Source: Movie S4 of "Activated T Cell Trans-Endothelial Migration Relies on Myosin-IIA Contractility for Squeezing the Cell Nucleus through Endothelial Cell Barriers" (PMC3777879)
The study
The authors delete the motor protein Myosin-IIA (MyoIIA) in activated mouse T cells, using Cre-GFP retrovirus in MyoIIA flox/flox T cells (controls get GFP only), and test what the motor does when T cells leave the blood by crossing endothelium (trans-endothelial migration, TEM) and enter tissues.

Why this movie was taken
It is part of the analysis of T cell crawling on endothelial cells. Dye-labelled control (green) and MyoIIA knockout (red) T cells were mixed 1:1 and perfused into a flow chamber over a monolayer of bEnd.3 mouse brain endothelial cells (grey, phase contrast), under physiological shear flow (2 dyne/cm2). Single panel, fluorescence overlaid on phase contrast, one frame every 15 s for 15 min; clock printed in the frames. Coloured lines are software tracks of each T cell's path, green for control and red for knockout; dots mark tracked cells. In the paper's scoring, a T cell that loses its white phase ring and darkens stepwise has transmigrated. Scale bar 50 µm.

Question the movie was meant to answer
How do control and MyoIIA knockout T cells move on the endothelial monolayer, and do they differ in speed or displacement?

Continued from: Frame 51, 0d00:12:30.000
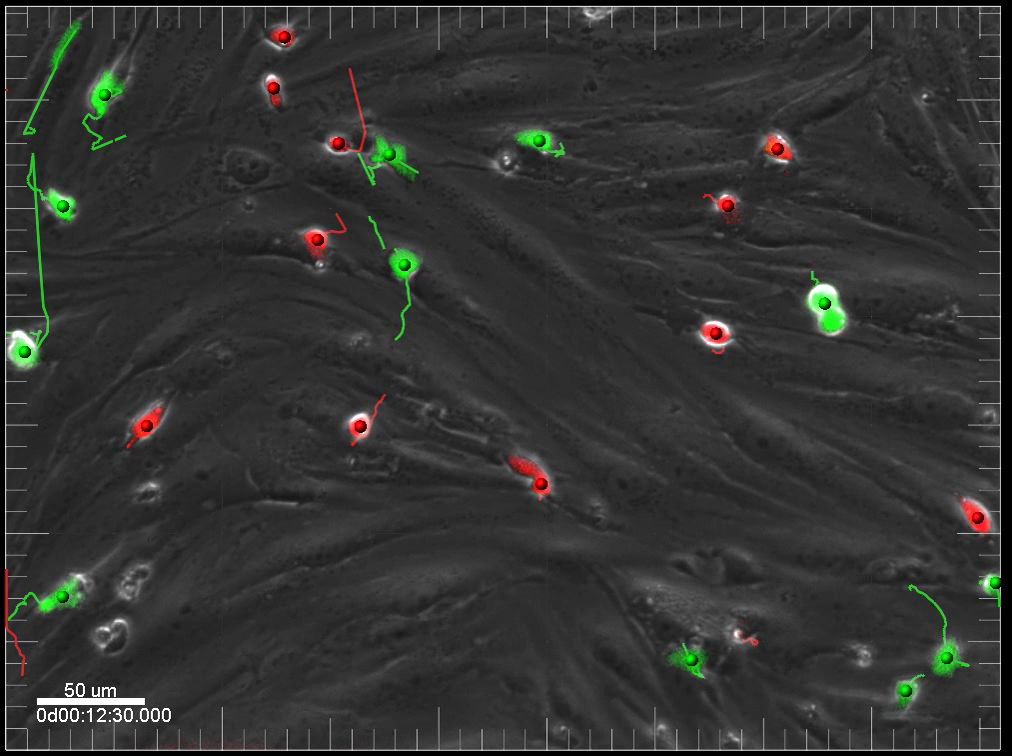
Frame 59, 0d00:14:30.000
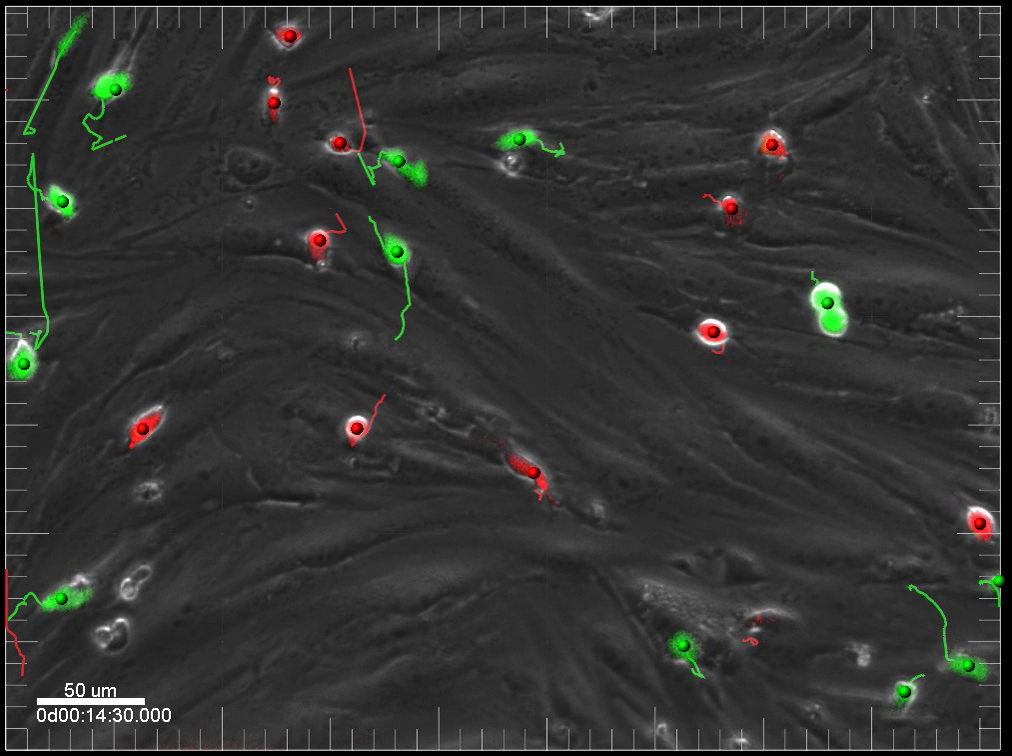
One knockout cell is slowly emptying its body into a protrusion, as controls do more readily. Over two minutes, the knockout with the upstream lobe has lost its compact, rounded body, which narrowed into a bright stalk with a thin tail downstream. The lobe's front hardly advanced and the cell's dye as a whole moved less than 1 µm, so this is redistribution within an anchored cell rather than travel. It is probably late crossing with a rear slow to release. A second knockout moved about 7 µm downstream into its dim process, leaving a small phase-bright remnant behind, perhaps also a lagging rear, though drag may help. A third has enlarged its dim lobe to the side while a small bright body stays above it.

Controls still travel more. The far-downstream flat one put out a new sideways lobe, then shifted about 11 µm into it; three others moved 7–9 µm, two of them upstream. Most remaining knockouts moved under 3 µm, but the touching controls also stayed put. This favours Myosin-IIA aiding rear release and body transfer rather than being essential for protrusion. The small faded knockout has lost its compact body and left faint dye, so crossing and fragmentation are both possible.

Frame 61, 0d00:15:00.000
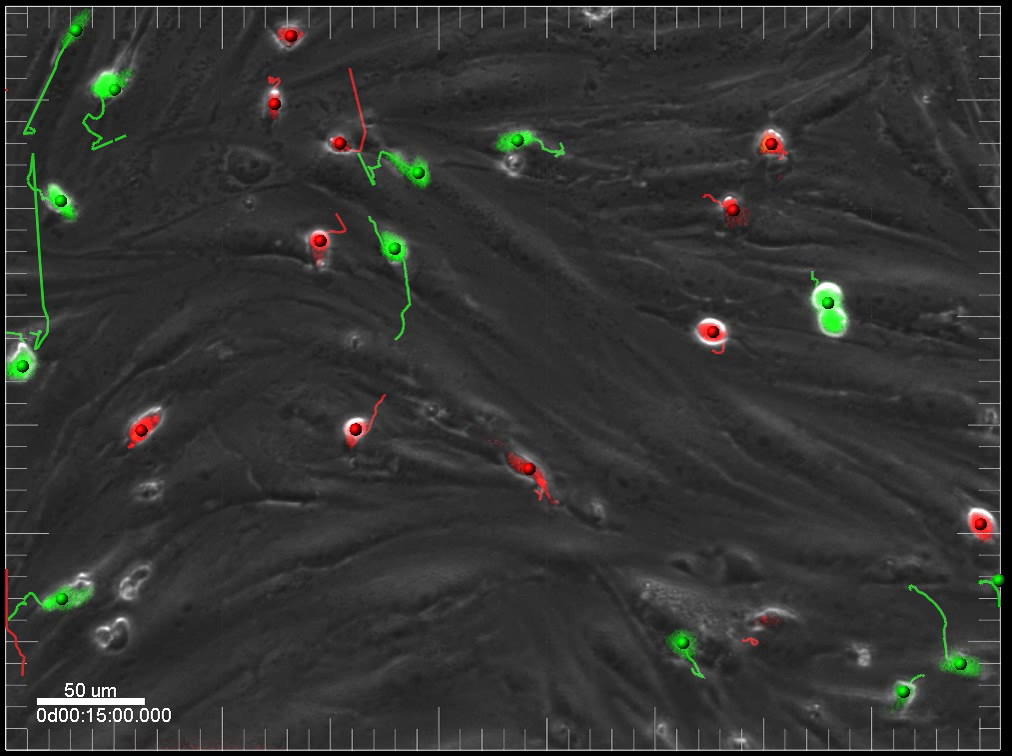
Control cells are still the ones turning spread fronts into travel as the recording ends, while knockouts mostly hold their bodies in place. One control keeps pouring its dyed contents obliquely downstream into a lobe it had already extended, leaving a narrower trailing part. The transfer is gradual: the cell's dye as a whole moved only about 3 µm in 30 s, roughly 5–6 µm/min. The tracked centre leaps about 10 µm in one interval because it passes from the rear lobe to the front one, so that step is not a burst of crawling. The far-downstream flat control has drawn back about 3–4 µm, so part of its last shift was probably dye moving within a spread cell. The thin control near the field's edge is tracked again, still ringless and probably beneath the endothelium.

The knockout that emptied its body into its upstream lobe is unchanged apart from a longer tail, still attached downstream. Other knockouts moved about 1 µm or less, but the touching controls did too. Overall, Myosin-IIA loss appears to reduce crawling and body transfer without abolishing arrest, protrusion or, probably, crossing; the effect on speed needs the pooled tracks, excluding slips and such centre jumps.

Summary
Activated T cells leave the stream by gripping endothelium, presumably through selectins and integrins, then polarising, crawling and crossing. At 0:00 all labelled cells are still carried by flow. Controls arrest by 0:30 and knockouts by 0:45; by 3:00 about 14 of each are held, and the stream has nearly emptied. Early bonds yield in both genotypes, with cells slipping up to tens of micrometres; one large knockout creeps downstream for minutes and is lost by 9:30. A control first spreads a lobe upstream and moves into it at 2:00–2:30, and by 5:00 sustained crawling is clear in several controls, which extend flat lobes and draw their bodies into them. From about 5:00 controls lose the phase ring, by 6:45 some are probably beneath the endothelium, and they keep moving. At the end about eight of 13 controls but only one or two of 11 knockouts in view lack a bright edge. Knockouts stretch, retract and, from about 8:30, extend dim lobes in at least four cells, yet most bodies stay nearly in place. One empties its body into its lobe and probably crosses late. Myosin-IIA therefore seems dispensable for arrest and protrusion, but helpful for moving the body after the front.

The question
Largely answered for this field. From 3:45 to 15:00, after the early slips, 11 controls have a median displacement of about 22 µm and 11 knockouts about 7 µm; median path speeds, sampled each minute, are about 2.5 and 1.0 µm/min. The thin control goes about 50 µm. The 3:45, 6:45 and 15:00 frames show this best. The distributions overlap: the touching control pair hardly moves, and some knockouts crawl. Cells in one field are not independent experiments, the edge-sliding knockout and cut-off cells are left out, and tracked centres can jump between lobes of one cell (14:45). Straight early segments mix slips, transport and possibly relinked identities with crawling. Some control travel is probably beneath the endothelium; phase dimming alone cannot prove this, since a knockout spindle dimmed without travelling and a companion movie of the same assay appears to mark some flat, dim controls as still above.

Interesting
1. Several controls crawl upstream (2:00–15:00). This could be active guidance by shear: CD4 T cells crawl upstream on ICAM-1, and blocking LFA-1 on other endothelium turns them downstream (PMC6527389). Guidance by endothelial alignment is the alternative. I am confident of the movement but not of a population bias. Test: reverse or stop the flow, and block LFA-1 or VLA-4 separately.

2. The probably crossing knockout keeps a bright stalk and thin tail behind (14:30–15:00), and other knockouts hold dim lobes without following them. Their rears may fail to contract or release integrins; myosin inhibition or Mst1 loss makes T cells multipolar and slow to detach the uropod (PMC4136924). A companion movie of one knockout shows a ringed body above a persistent dim lobe. Confidence is moderate for the pattern, low for the cause; shear could also draw out a tail. Test: confocal imaging with labelled junctions and active LFA-1, plus rescue with wild-type or motor-dead Myosin-IIA.

3. A control lands beside an arrested control at 2:00, is joined to it by a dyed bridge until about 4:15, touches it from about 5:45 and then both stay nearly stationary and ringed. Because the two arrived separately, T cell–T cell adhesion fits better than an unfinished division; it may suppress crawling. The contact is clear, but its effect is a guess. Test: compare paired with single cells, using membrane labels and adhesion blockade.

